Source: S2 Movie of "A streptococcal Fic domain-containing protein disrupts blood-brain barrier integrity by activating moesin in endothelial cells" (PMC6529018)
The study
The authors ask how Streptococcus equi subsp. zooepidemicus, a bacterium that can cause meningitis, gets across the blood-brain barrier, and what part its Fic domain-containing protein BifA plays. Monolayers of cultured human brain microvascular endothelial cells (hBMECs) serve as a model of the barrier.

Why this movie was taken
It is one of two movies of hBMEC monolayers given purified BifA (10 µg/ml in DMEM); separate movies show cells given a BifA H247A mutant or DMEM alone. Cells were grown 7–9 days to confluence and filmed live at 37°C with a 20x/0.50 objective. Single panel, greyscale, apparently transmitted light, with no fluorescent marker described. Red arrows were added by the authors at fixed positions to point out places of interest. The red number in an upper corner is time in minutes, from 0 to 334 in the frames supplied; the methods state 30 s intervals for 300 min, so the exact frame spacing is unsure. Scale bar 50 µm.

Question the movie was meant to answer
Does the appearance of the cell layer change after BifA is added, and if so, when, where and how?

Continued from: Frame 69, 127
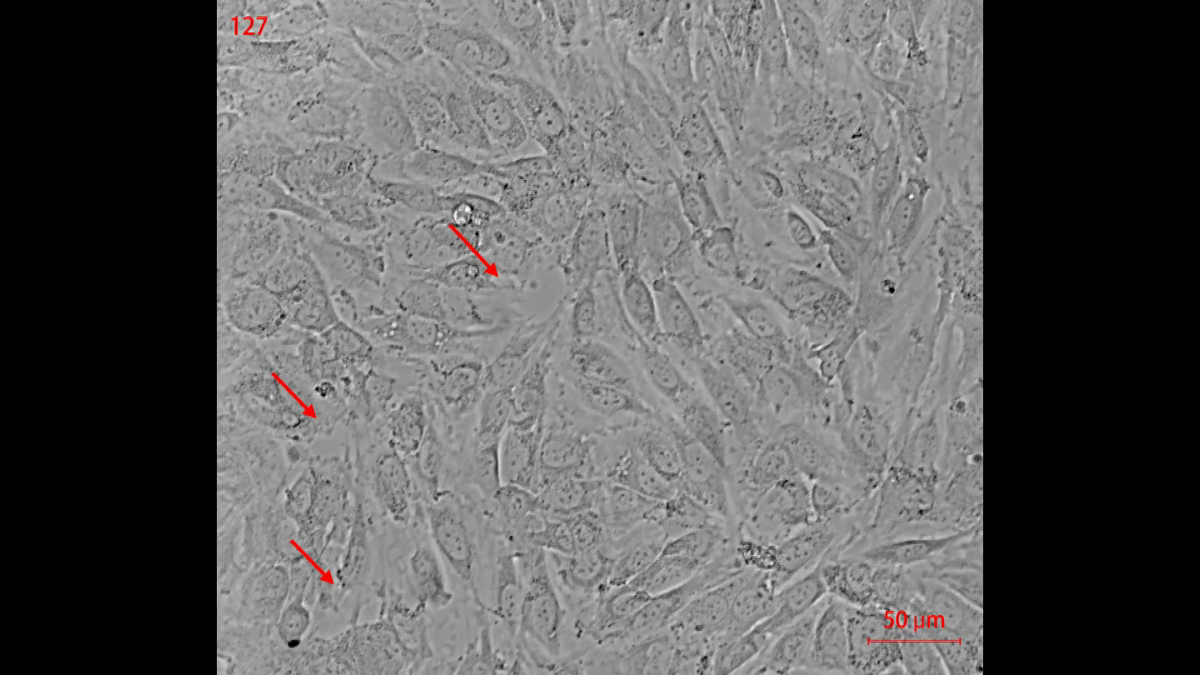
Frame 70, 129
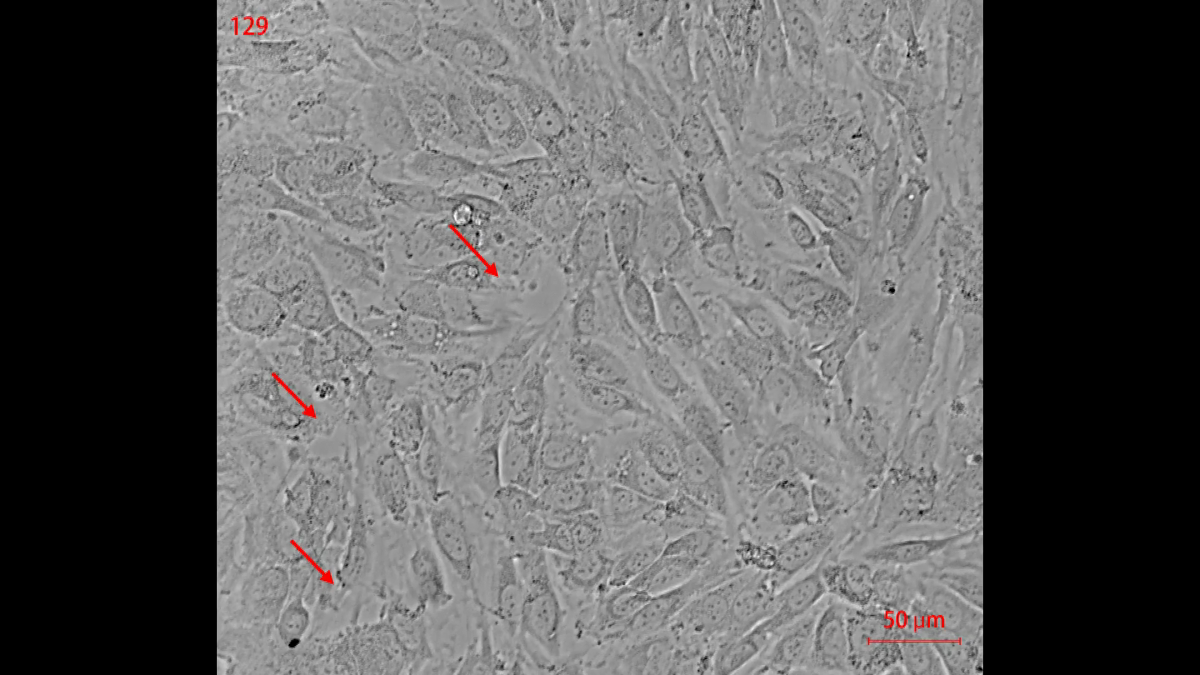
The endothelial sheet again holds its shape over these two minutes. The triangular cell keeps its concave sides and pointed corners, and the two cells below it still flank a bright seam that has neither lengthened nor widened. Contractile pull and the remaining adhesions therefore still look roughly balanced, and the broad striated cell stays spread. The smooth patches at the central and middle arrows do not visibly enlarge or refill, so whatever bared or thinned them is neither accelerating nor being repaired on this timescale.

The clearest change is in a small round body near the edge of the field, beyond the striated cell: a dark, haloed clump looks more granular. Its appearance has already been varying from frame to frame over the last few minutes, so this is probably a loose or rotating body, or a focus change, rather than a cell collapsing. The small dark spot where the striations converge was already there. Neither pulls neighbouring margins apart, so neither is evidence that BifA is opening the layer.

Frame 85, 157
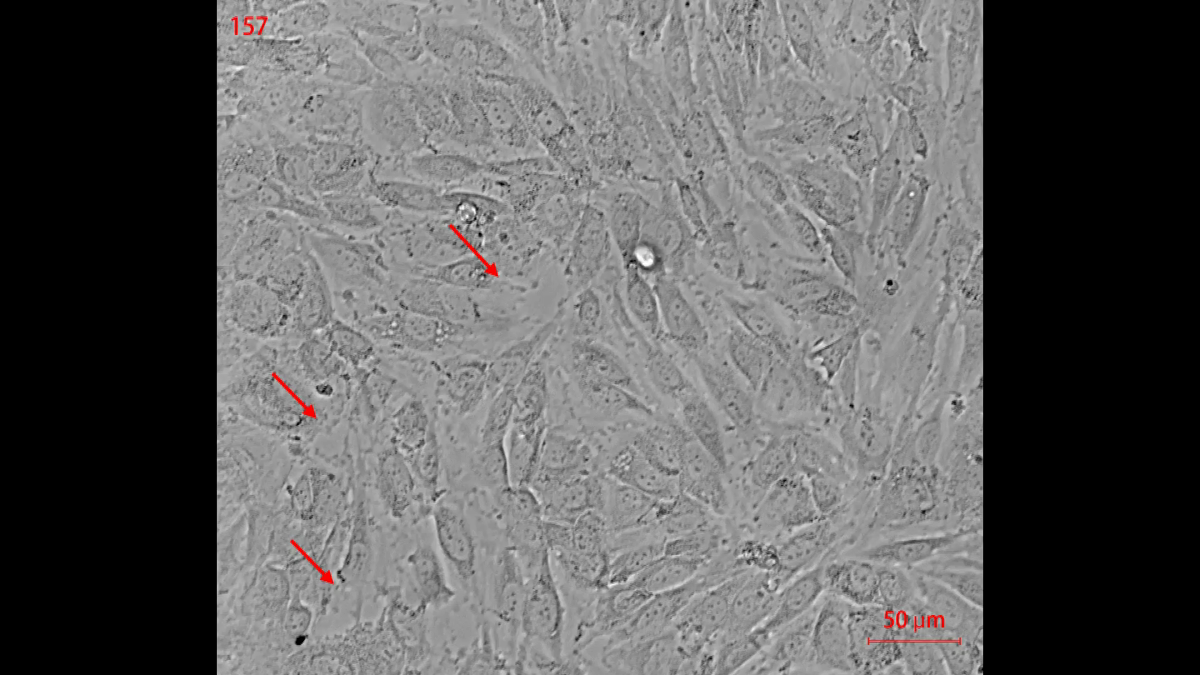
The openings in the sheet persist while the cell on the far side of the central patch contracts further. That small cell, a neighbour of the spindle cell that retracted early, narrows from a broad triangle to a slim oval by about clock 142 and shifts slightly away from the patch; only a small spike points back. Its loss of spread area suggests actomyosin now outweighing its adhesions. The patch itself stays at about 230–250 µm². Across it the neighbour's fan fades, consistent with continued loss of tension or a thinning lamella, and the broad cell further left exchanges a dark, blunt end for finer prongs, so that end is remodelling.

Near the lower arrow, the smooth areas beside the granular and jagged cells lose most of their faint streaks and look larger, suggesting that thin cytoplasm is drawing back there too. Below the central arrow, the narrow cell is flanked by a brighter, apparently wider strip, though a strip alone does not prove a gap.

A highly refractile round body, about 12 µm across, appears over cells right of the central arrow only at clock 157. The cells beneath remain spread, so it is more likely a detached, perhaps dying cell that drifted in than one rounding up there, and it says little about BifA toxicity.

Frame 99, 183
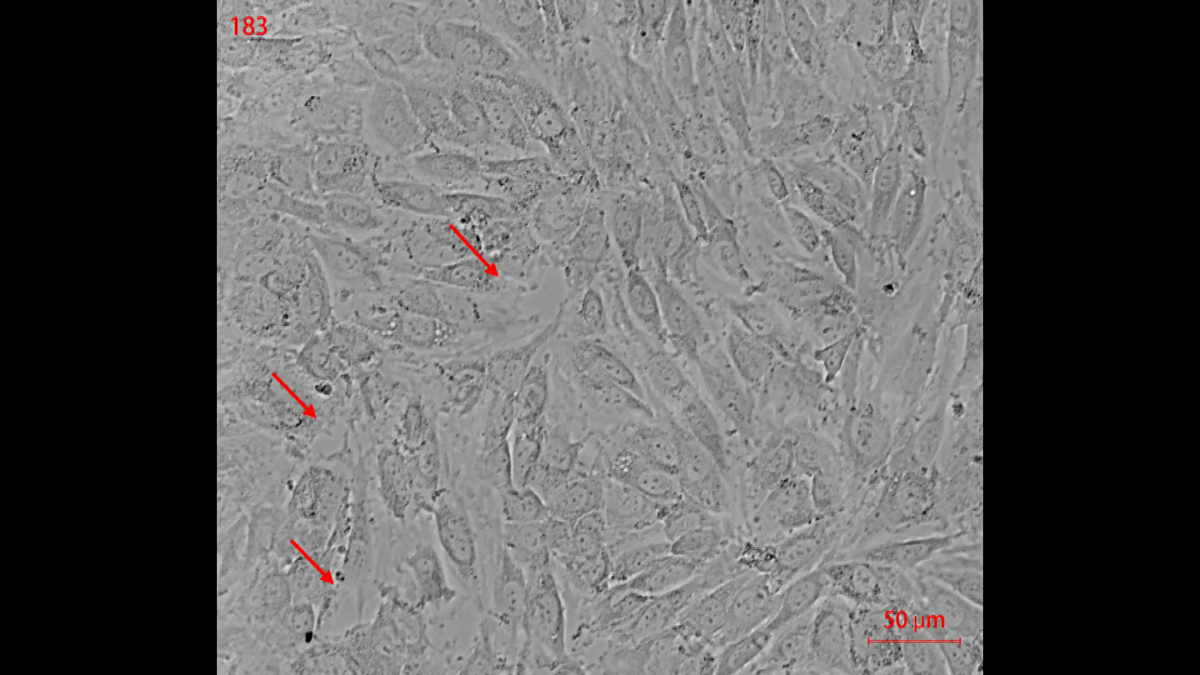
The vacuolated, stressed cell near the central arrow breaks up, while the surrounding endothelial cells stay spread. Its large refractile sphere is stable until about clock 174, then collapses by clock 179 into dark granules and small clear bodies, and by clock 183 some of this bright material lies displaced beside the cluster. Such an abrupt loss fits a large bleb or vacuole rupturing and shedding fragments, and since this cell was abnormal from the start, it does not implicate BifA. The round body that appeared over cells right of the central arrow is gone, with the cells beneath intact, which supports a loose cell drifting through.

The openings differ in their fate. The central patch persists at about 210–240 µm² behind a concave edge that may carry tension. At the middle arrow the smooth patch becomes smaller as textured margins advance on it, so that opening can be at least partly re-covered. Near the lower arrow the smooth area stays sharply bordered and the cell margin above it becomes beaded, suggesting continued local retraction. Below the central arrow, the bright strip beside the narrow cell persists to about clock 174, then shortens and narrows as its margin partly re-approaches its neighbour. Retraction and closure still coexist, without sheet-wide contraction.

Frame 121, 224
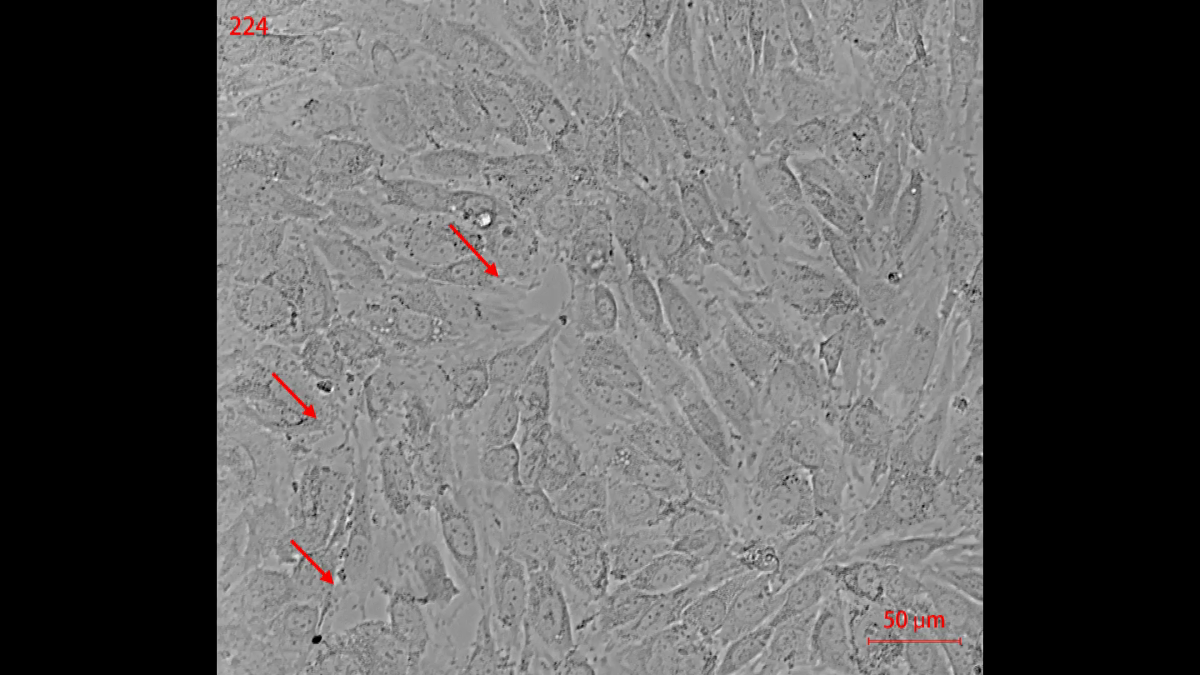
The central opening holds while its neighbours keep drawing away from it or remodelling. The patch stays at about 210–240 µm² with a sharp concave rim. The small cell beyond it rounds out into an oval with one thick, dark edge and shifts about 5 µm farther from the patch, as a cell losing its anchorage on that side would. The long process curving along the patch's lower edge keeps its reach; between about clock 217 and 220 an irregular dark clump appears suddenly on it and compacts into a knob. Such an arrival without prior shortening of the process looks more like a fragment settling than recoil.

At the middle arrow the smooth patch is reduced to a narrow slit, so cells there are largely re-covering it. Near the lower arrow, the jagged cell becomes slimmer beside the persisting smooth area. Below the central arrow, the strip beside the narrow cell lasts past clock 211, then narrows as cells draw together, so closure continues alongside retraction.

The vacuolated cell again holds a refractile body. The fragment displaced from it at clock 183 wanders on over intact cells, passing several of them, so it is loose material. BifA's contribution remains unproven.

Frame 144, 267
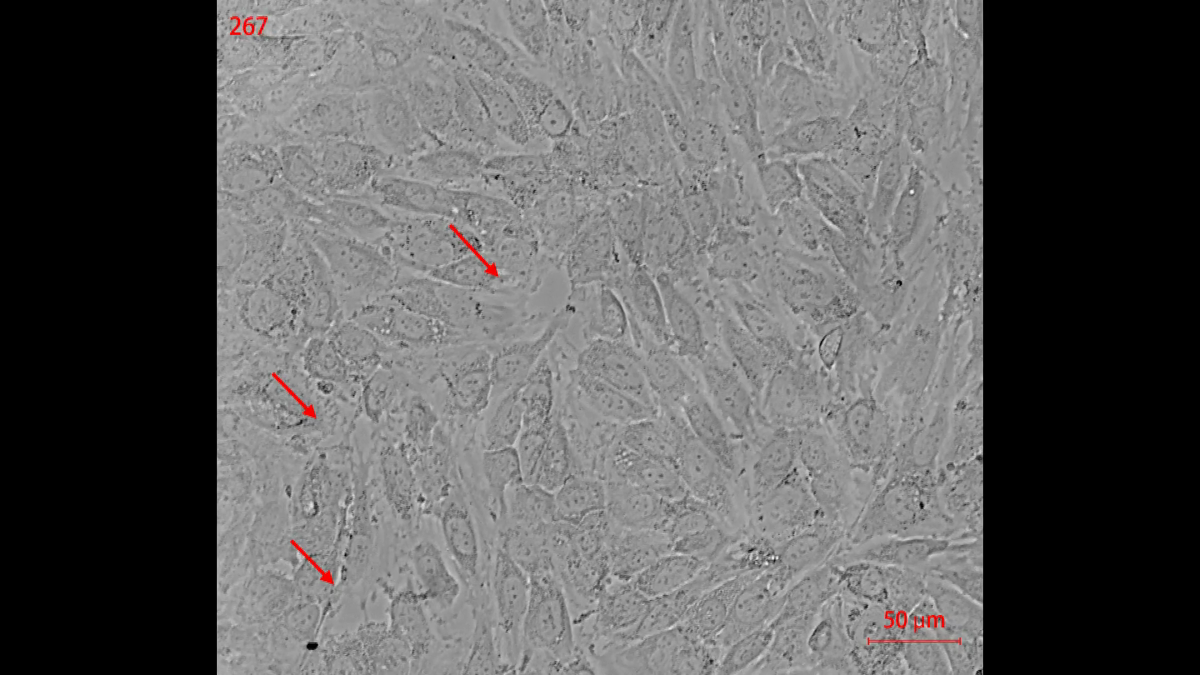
The small triangular endothelial cell beside the broad striated cell is losing the anchorage that held it stretched. Its concave, pointed outline smooths from about clock 239, and by clock 267 it is a sharply bounded lens roughly 20 µm long. Bowed-out sides suggest that corner adhesions are weakening and cortical tension now sets its shape. It may be rounding up before detaching or dying, but it could still re-spread. At lower right a second cell draws in to a small, dark-outlined oval by clock 267, so failing spread is no longer limited to one cell, though neighbours of both stay spread.

The central patch narrows somewhat, from about 240 to 180 µm², and its rim softens, so margins can still advance on it. The dark knob slides about 7 µm along that rim, slightly ahead of the process tip; a fragment carried by the rim or a tip adhesion left as the process draws back would both fit. Near the middle arrow the old slit fades, but a smooth slot opens just beside it between thin streaks. Below the central arrow, bright seams outline more of a small cell group, compatible with margins drawing in, but not proven gaps.

The refractile material in the vacuolated cell shifts sideways and is gone by clock 267, so some was probably shed. The wandering body also leaves intact cells behind. Retraction remains patchy, and BifA's role unproven.

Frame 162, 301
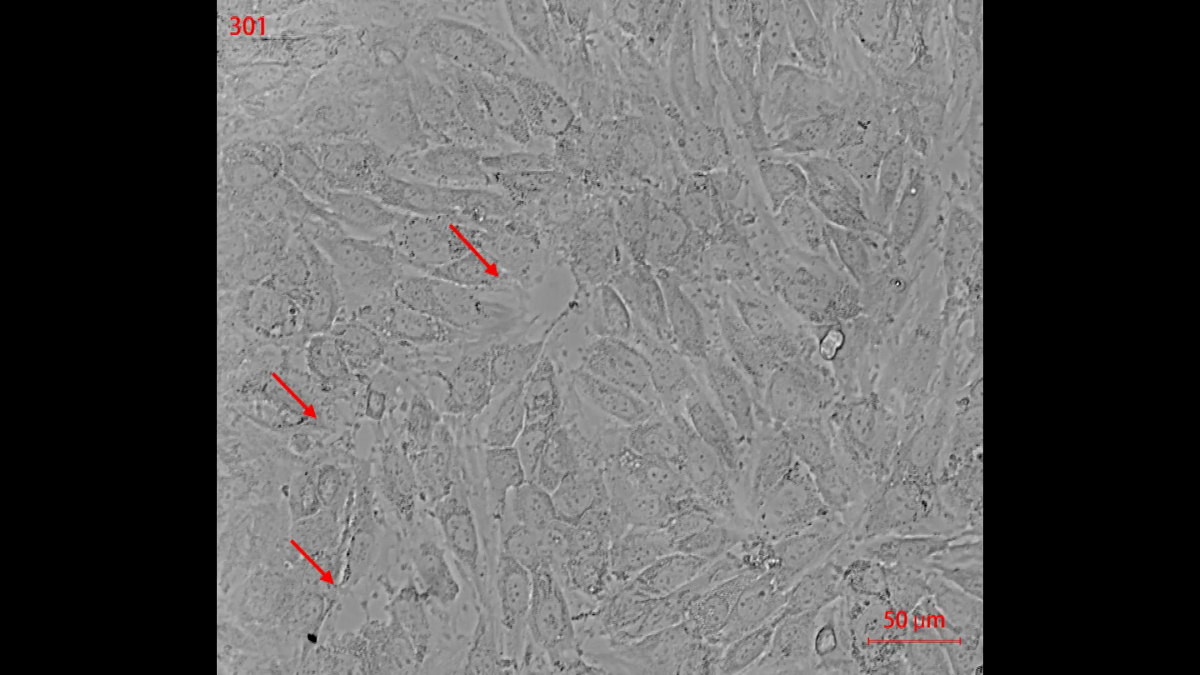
A second opening forms beside the central patch as the process between them wastes away. The process that curved along the patch's lower edge thins until, by about clock 291, only a fine beaded strand runs to the dark knob, as a retraction fibre does when a cell body withdraws from a surviving tip attachment. Below the strand a new featureless area appears from about clock 274 and is roughly 70 µm² by clock 301, while the first patch recovers from about 180 to 260 µm². The loss of that process probably joins in exposing the substrate, with an ultrathin lamella still possible.

The small cell beside the broad striated cell goes on losing its anchorage and rounds up. It broadens by about clock 284, becomes thick and refractile by clock 289, and from clock 295 has a waist between two lobes, at roughly 17 µm long. Cortical actomyosin now probably dominates over adhesion. Two lobes could mean blebbing in a dying cell or cytokinesis; its long prior shrinkage favours the former, but chromatin is not visible. Its neighbours stay spread.

Near the middle arrow another cell shrinks into a small angular body, and the outlined cell at lower right thickens and brightens inside. More cells are retracting, still singly, and BifA's role needs the control movies.

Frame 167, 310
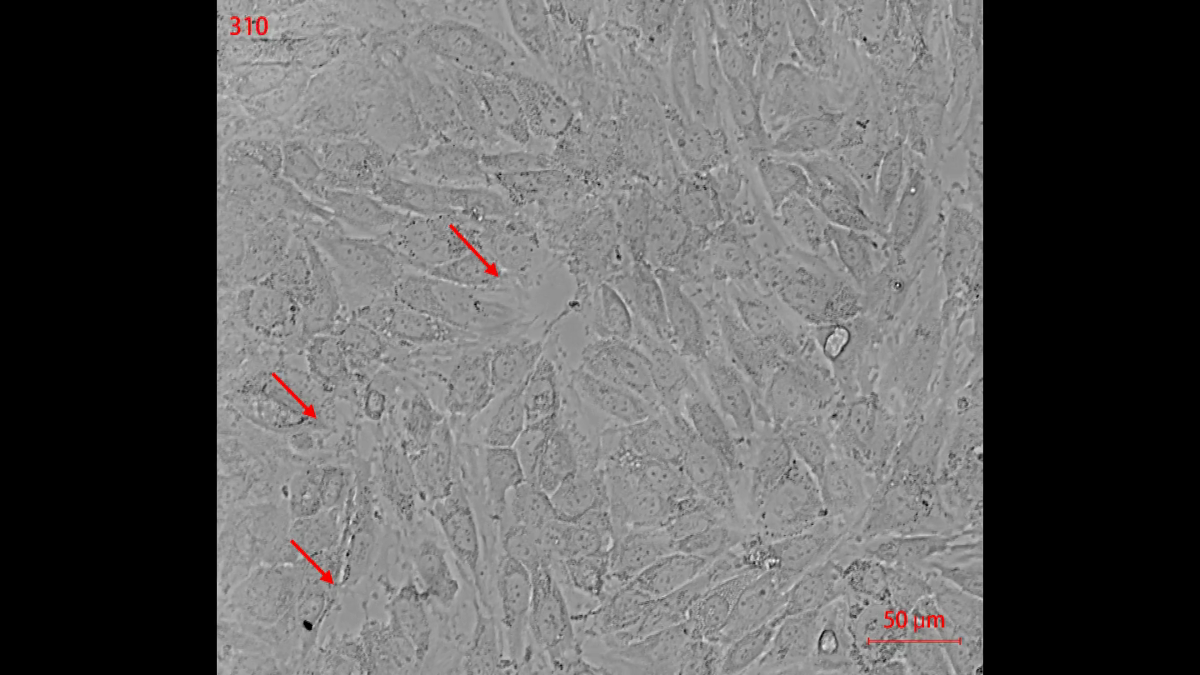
The second opening below the central patch roughly doubles, from about 70 to 130 µm², while the first stays near 260 µm². The two lie on either side of the thin strand to the dark knob, so the margins on that side are still drawing back and leaving only this fibre between them. The bright seams farther below persist without clear widening.

Three isolated endothelial cells remain poorly spread, with cortical tension probably outweighing their remaining adhesion. The refractile cell beside the broad striated cell keeps its two lobes at first; its waist becomes shallow from about clock 306, and by clock 310 only a slight indentation remains in one thick, uneven body. A waist that opens again without two daughters makes successful cytokinesis less likely and favours blebbing or rounding before detachment; rotation of a loosening cell could also hide it. Near the middle arrow, the small angular body blunts its corners and ends as a compact oval, as expected if its last corner attachments are yielding. The outlined cell at lower right becomes rounder and brighter inside, so it is probably thickening too.

Neighbours are not torn apart where these single cells round up, and the openings lie elsewhere, so rounding and gap formation look like separate events here. Neither establishes BifA toxicity.

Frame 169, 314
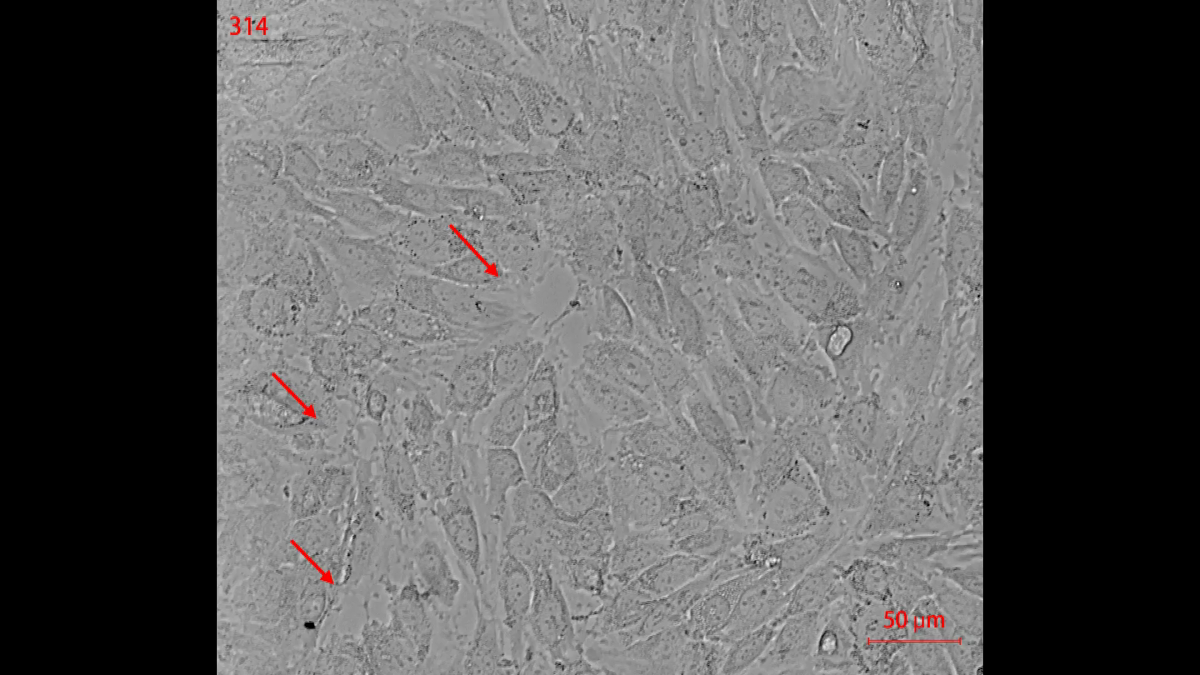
The endothelial sheet keeps its overall arrangement over these four minutes, with two openings now bounded at the central arrow. The larger patch has a curved border where the neighbour's pale ribs stop, so the ribbed fan is probably a thin lamella under some tension, with bare substrate or a still thinner sheet beyond it. The smaller opening on the other side of the strand is also sharply outlined and about 20 µm long. The strand to the dark knob still spans the strip between them, consistent with a remaining attachment, and both areas hold their size, so withdrawal has paused rather than reversed.

Smooth areas beside the middle and lower arrows gain crisper rims without nearby cell bodies clearly drawing back; a focus shift may account for much of this, and I would not call it new opening there.

The refractile cell beside the broad striated cell stays thick and shifts only slightly, and the compact oval near the middle arrow remains rounded. Neither visibly re-spreads or detaches, so failure of spreading remains confined to single cells and BifA's role is unproven.

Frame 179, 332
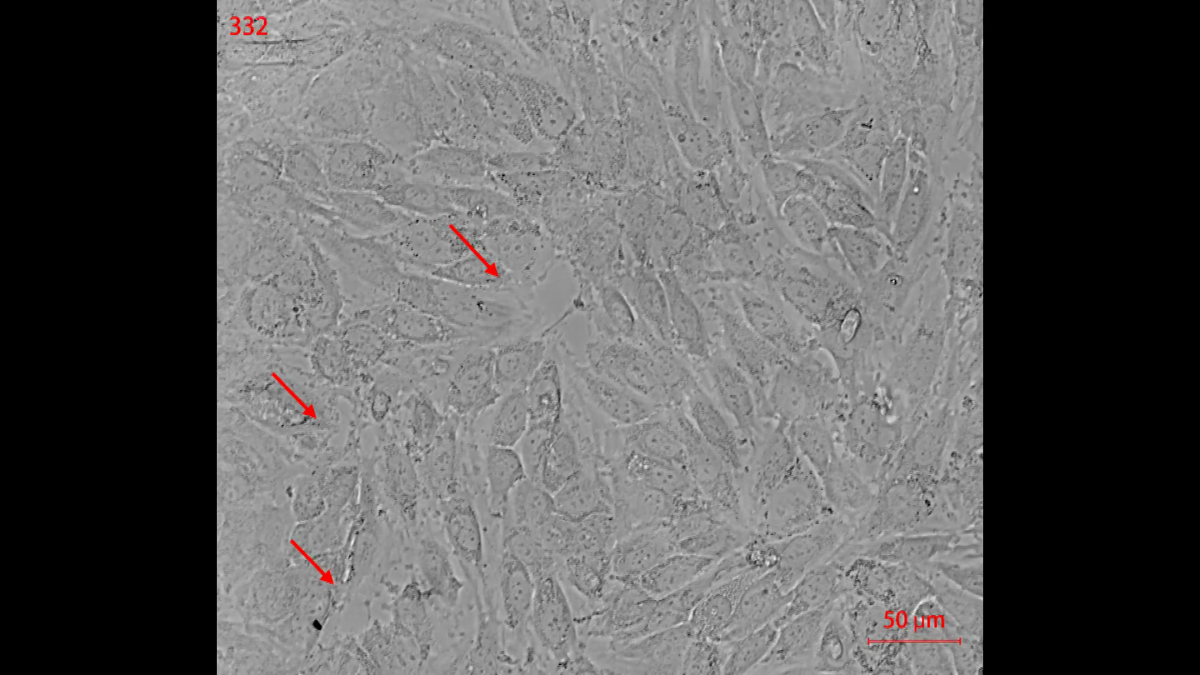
The rounded endothelial cell beside the broad striated cell is losing its place in the sheet without tearing its neighbours apart. It creeps about 10 µm along them and by clock 332 is slimmer and less refractile, so it is probably held by few adhesions, though flattening, reorientation or focus could also dim it. The compact oval near the middle arrow stays rounded. The outlined cell at lower right goes the other way: from about clock 319 its dark rim fades and a broader, triangular margin shows around a bright centre, so it is probably flattening again. Rounding here is therefore not always a one-way step toward detachment.

At the central arrow, the strand to the dark knob persists and looks straight, as a fibre anchored at both ends and under tension would, which strengthens the case for a residual attachment. The larger patch remains about 270 µm²; the smaller one narrows near clock 323, then is about as large as before, so neither refills for long. Below, the Y-shaped seam persists but thins slightly, so those cells are not separating.

A refractile cluster appears only at clock 332 over spread cells in the right half, more likely loose material than new rounding. Isolated retraction in a mostly spread layer still leaves BifA's role to the controls.

